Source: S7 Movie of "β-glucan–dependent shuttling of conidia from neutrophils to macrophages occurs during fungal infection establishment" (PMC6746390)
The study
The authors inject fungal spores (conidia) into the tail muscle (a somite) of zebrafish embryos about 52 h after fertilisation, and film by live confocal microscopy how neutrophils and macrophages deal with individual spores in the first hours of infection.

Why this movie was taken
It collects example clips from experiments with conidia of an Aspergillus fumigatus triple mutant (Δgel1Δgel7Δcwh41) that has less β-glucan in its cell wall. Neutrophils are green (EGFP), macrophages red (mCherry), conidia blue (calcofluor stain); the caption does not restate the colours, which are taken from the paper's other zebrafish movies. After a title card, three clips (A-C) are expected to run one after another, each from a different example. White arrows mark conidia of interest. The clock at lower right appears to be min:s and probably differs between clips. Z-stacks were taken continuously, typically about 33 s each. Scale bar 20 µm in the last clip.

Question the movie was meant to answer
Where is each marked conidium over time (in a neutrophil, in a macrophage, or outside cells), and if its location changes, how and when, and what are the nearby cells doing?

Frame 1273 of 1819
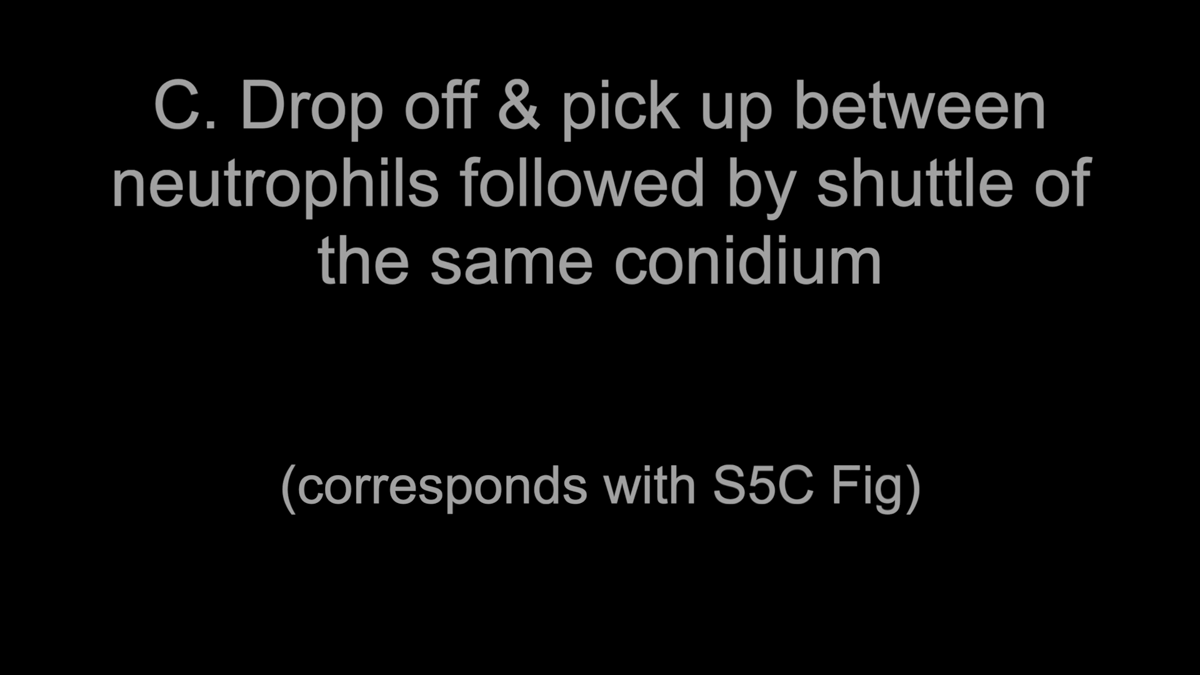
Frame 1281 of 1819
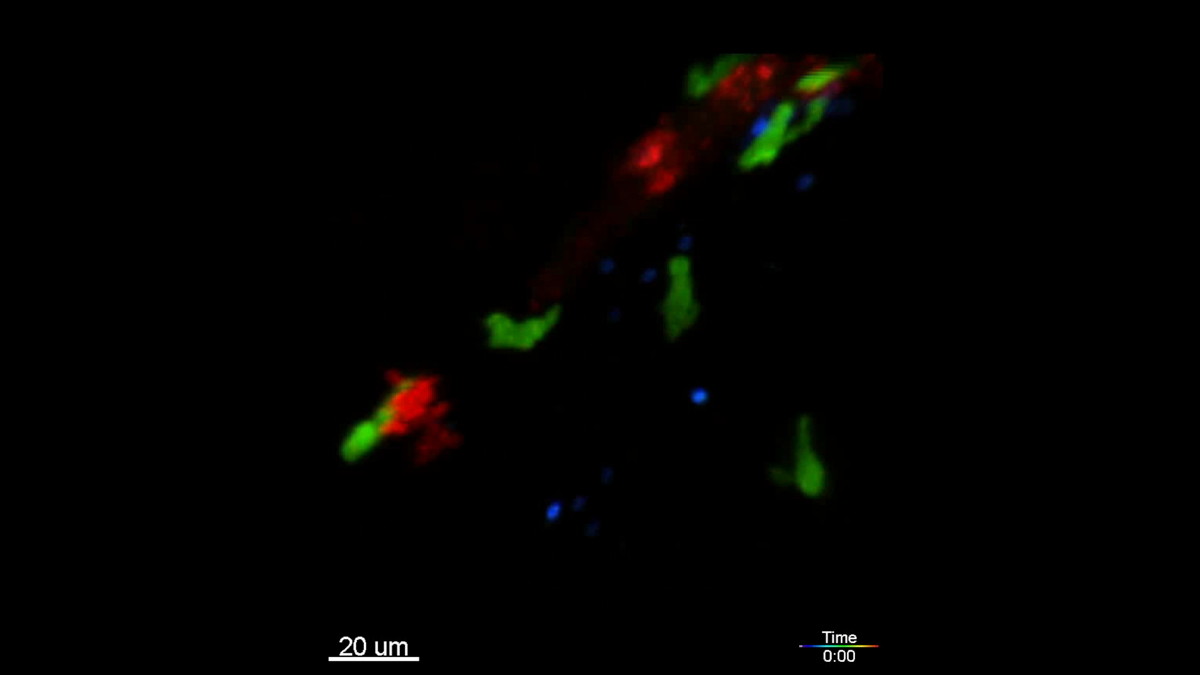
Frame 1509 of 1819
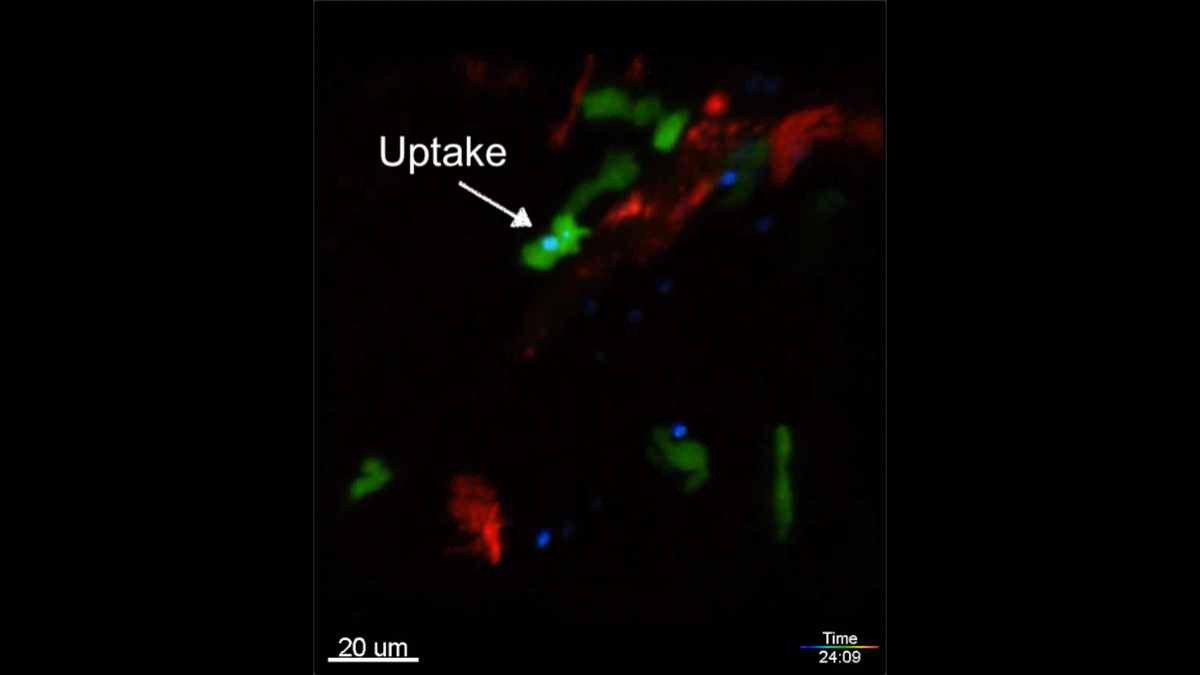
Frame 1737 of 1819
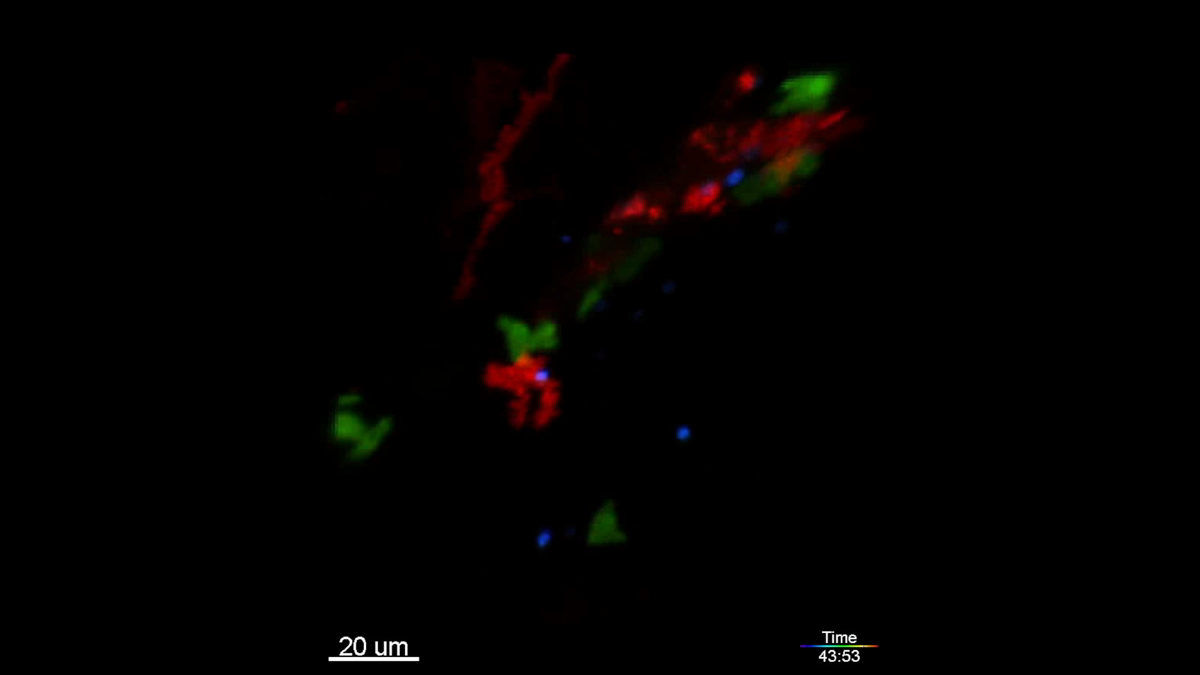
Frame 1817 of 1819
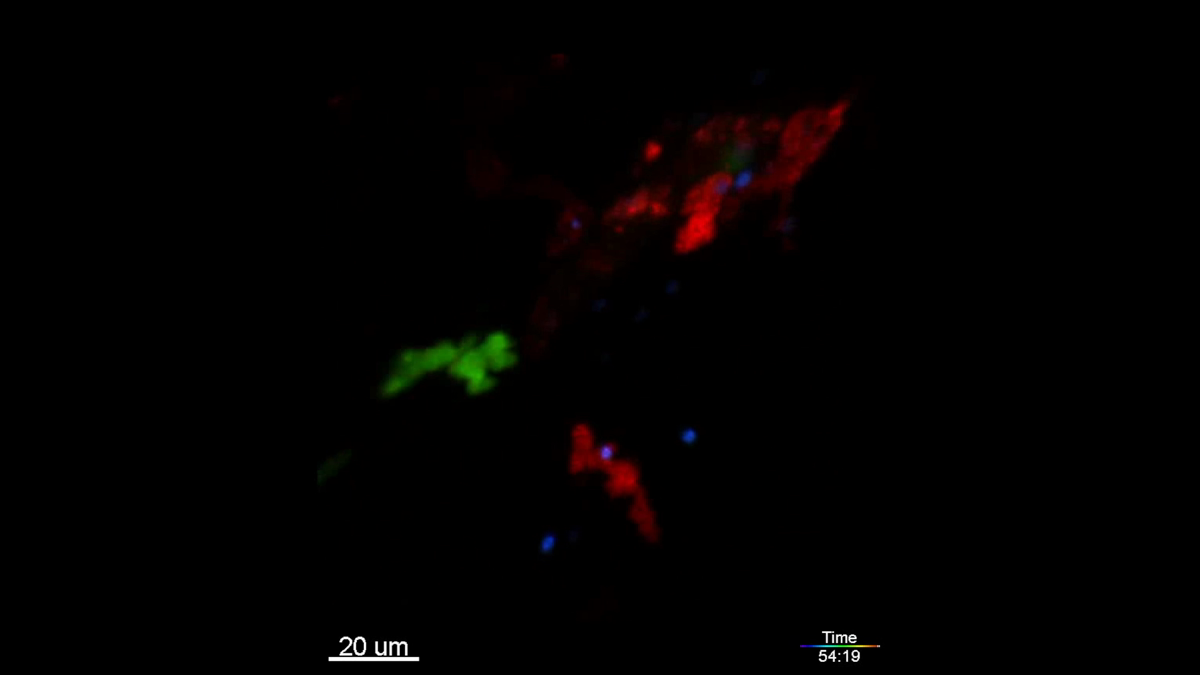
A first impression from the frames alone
A small calcofluor particle stays behind where the marked conidium had been as the new neutrophil pulls the conidium away. At 23:36 one bright calcofluor spot sits in the recipient neutrophil. At 24:09 there are two: the bright spot has shifted a few µm with the cell, and a smaller, dimmer one lies very close to the earlier position. At 25:47 the bright spot has left with the neutrophil and the small one is bare and still. No separate small spot is obvious there at 17:01. The notes call it a second particle shed by the cell, but the position suggests it came off the conidium. It could be the dimmer partner of a doublet (the bright spot looks larger before this than later), stained wall or coat material pulled off during uptake, or an unrelated dim spore hidden by glare. Wall fragments left outside cells could signal to later phagocytes.

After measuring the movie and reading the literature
Small stained speck parts from a passed-on spore
In one filmed event, when a second neutrophil took up a fungal spore that another had dropped, a small stained speck appeared beside it, stayed bare in the tissue for about 20 minutes, and was then apparently collected by a macrophage; the speck may have been stuck to the spore beforehand.

What could not be tested comes first: the depth of the two spots, the unclipped brightness of the spore, and whether the speck holds fungal cytoplasm. Everything here is one event, in projected, clipped video.

The event itself is real. In clip C a dropped spore is taken up by a second neutrophil, and between 23:36 and 24:09 one calcofluor spot becomes two, 4.4 µm apart. The bright spot leaves inside the neutrophil; the small one stays and is found in all 56 later images.

It was very unlikely to be lying there beforehand: in 15 of 15 sampled frames before the spore arrived, the drift-corrected site was empty. Two signs suggest it came with the spore. From about 14 min, while the first neutrophil was still attached, the marked spot shows a side bulge whose direction changes. A two-source fit places an extra source well off centre in 15 of 18 fits before the split, 1 of 17 after it and 0 of 14 on an untouched spore. The reading is therefore a spore with a small stained satellite that parted during uptake, not necessarily material torn off by the second neutrophil.

Several measurements do not help that reading. The marked spot lost 22% of its signal overall, but only 9% just after the split; two controls lost 4-6%, while a third, dim one lost 19%. The fitted satellite is no brighter than fit errors on controls, and ring asymmetry did not fall. A neutrophil shedding its own particle remains possible.

What the speck is stays open. At about 1.5 µm it looks smaller than the spores measured beside it, but other small dots occur in the same movie and a bright/dim pair is seen in clip B, and calcofluor staining is known to vary between conidia (PMC7218287). A dim spore and a fragment are about equally likely.

Its later history was not in the first reader's note. It stays almost still until about 45 min, when a thin macrophage process reaches it, red rises around it, and it shifts about 5.7 µm. That looks like collection, but enclosure is not shown. The spore had meanwhile gone to another macrophage.

S5C Fig shows the dot unmarked; the text passages read do not mention it; S1 Table was not opened. It appeared in 1 of 4 labelled drop-off and re-uptake events of S7 and in 0 of 2 other movies, coarsely screened. Literature searches found no report of spore pieces left at a hand-over.

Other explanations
1. Carried in and shed by the recipient or another neutrophil: about 20%. For: several green cells pass and both spots overlay the recipient at 24:09; the marked spore's signal loss is not cleanly timed. Against: no separate small spot in the blue frames before 24:09, and the earlier bulge.
2. Unrelated spore already there or arriving from outside the imaged depth: about 8%. Against: site empty in 15 of 15 sampled frames before the spore arrived. The drift estimate is imperfect and depth was not seen.
3. Autofluorescent debris: about 5%. Red/blue 0.14 against 0.07 in spores, but it lies beside a red streak; green/blue 0.29 matches spores (0.29-0.32).
4. Motion ghost, compression or bleed-through: about 2%; detected in 56 of 56 later images and usually clear of green.
The marked spore's drop could also be a depth change alone.

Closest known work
PMC6746390 (source, opened, passages): nearest; the same clip and the same drop-off and pick-up, treating the cargo as one conidium. It also reports two or more conidia moved together or in succession, so clustered cargo is known. Left as new: the small speck that stays behind and its later association with a macrophage, in one event.
PMC7218287 (opened, passages): calcofluor staining varies between and within A. fumigatus conidia, which allows a dim partner spore; no fragment release in the passages read.
Abstracts only, not opened: PMC11537108 (prepared wall nanoparticles, 70-200 nm, affect macrophages), PMC6091969 and PMC6010348 (phagocytes and spores in zebrafish), PMC8850298 and PMC8616307 (trogocytosis of live cells, not walled spores).

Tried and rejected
Elongation of a single Gaussian: present before and after, does not discriminate. Ring asymmetry: does not support the satellite, since relative asymmetry is no lower after the split. Intensity budget: suggestive only, because of clipping, late timing and one control at -19%. Small-spot census: other 29-43 px dots exist in S7A and S7B; persistent candidates in S1A resolved to a dot present from the start; S2A and S2E candidates were not resolved. A bright/dim pair is seen in S7B at 777, so pairs are not rare.

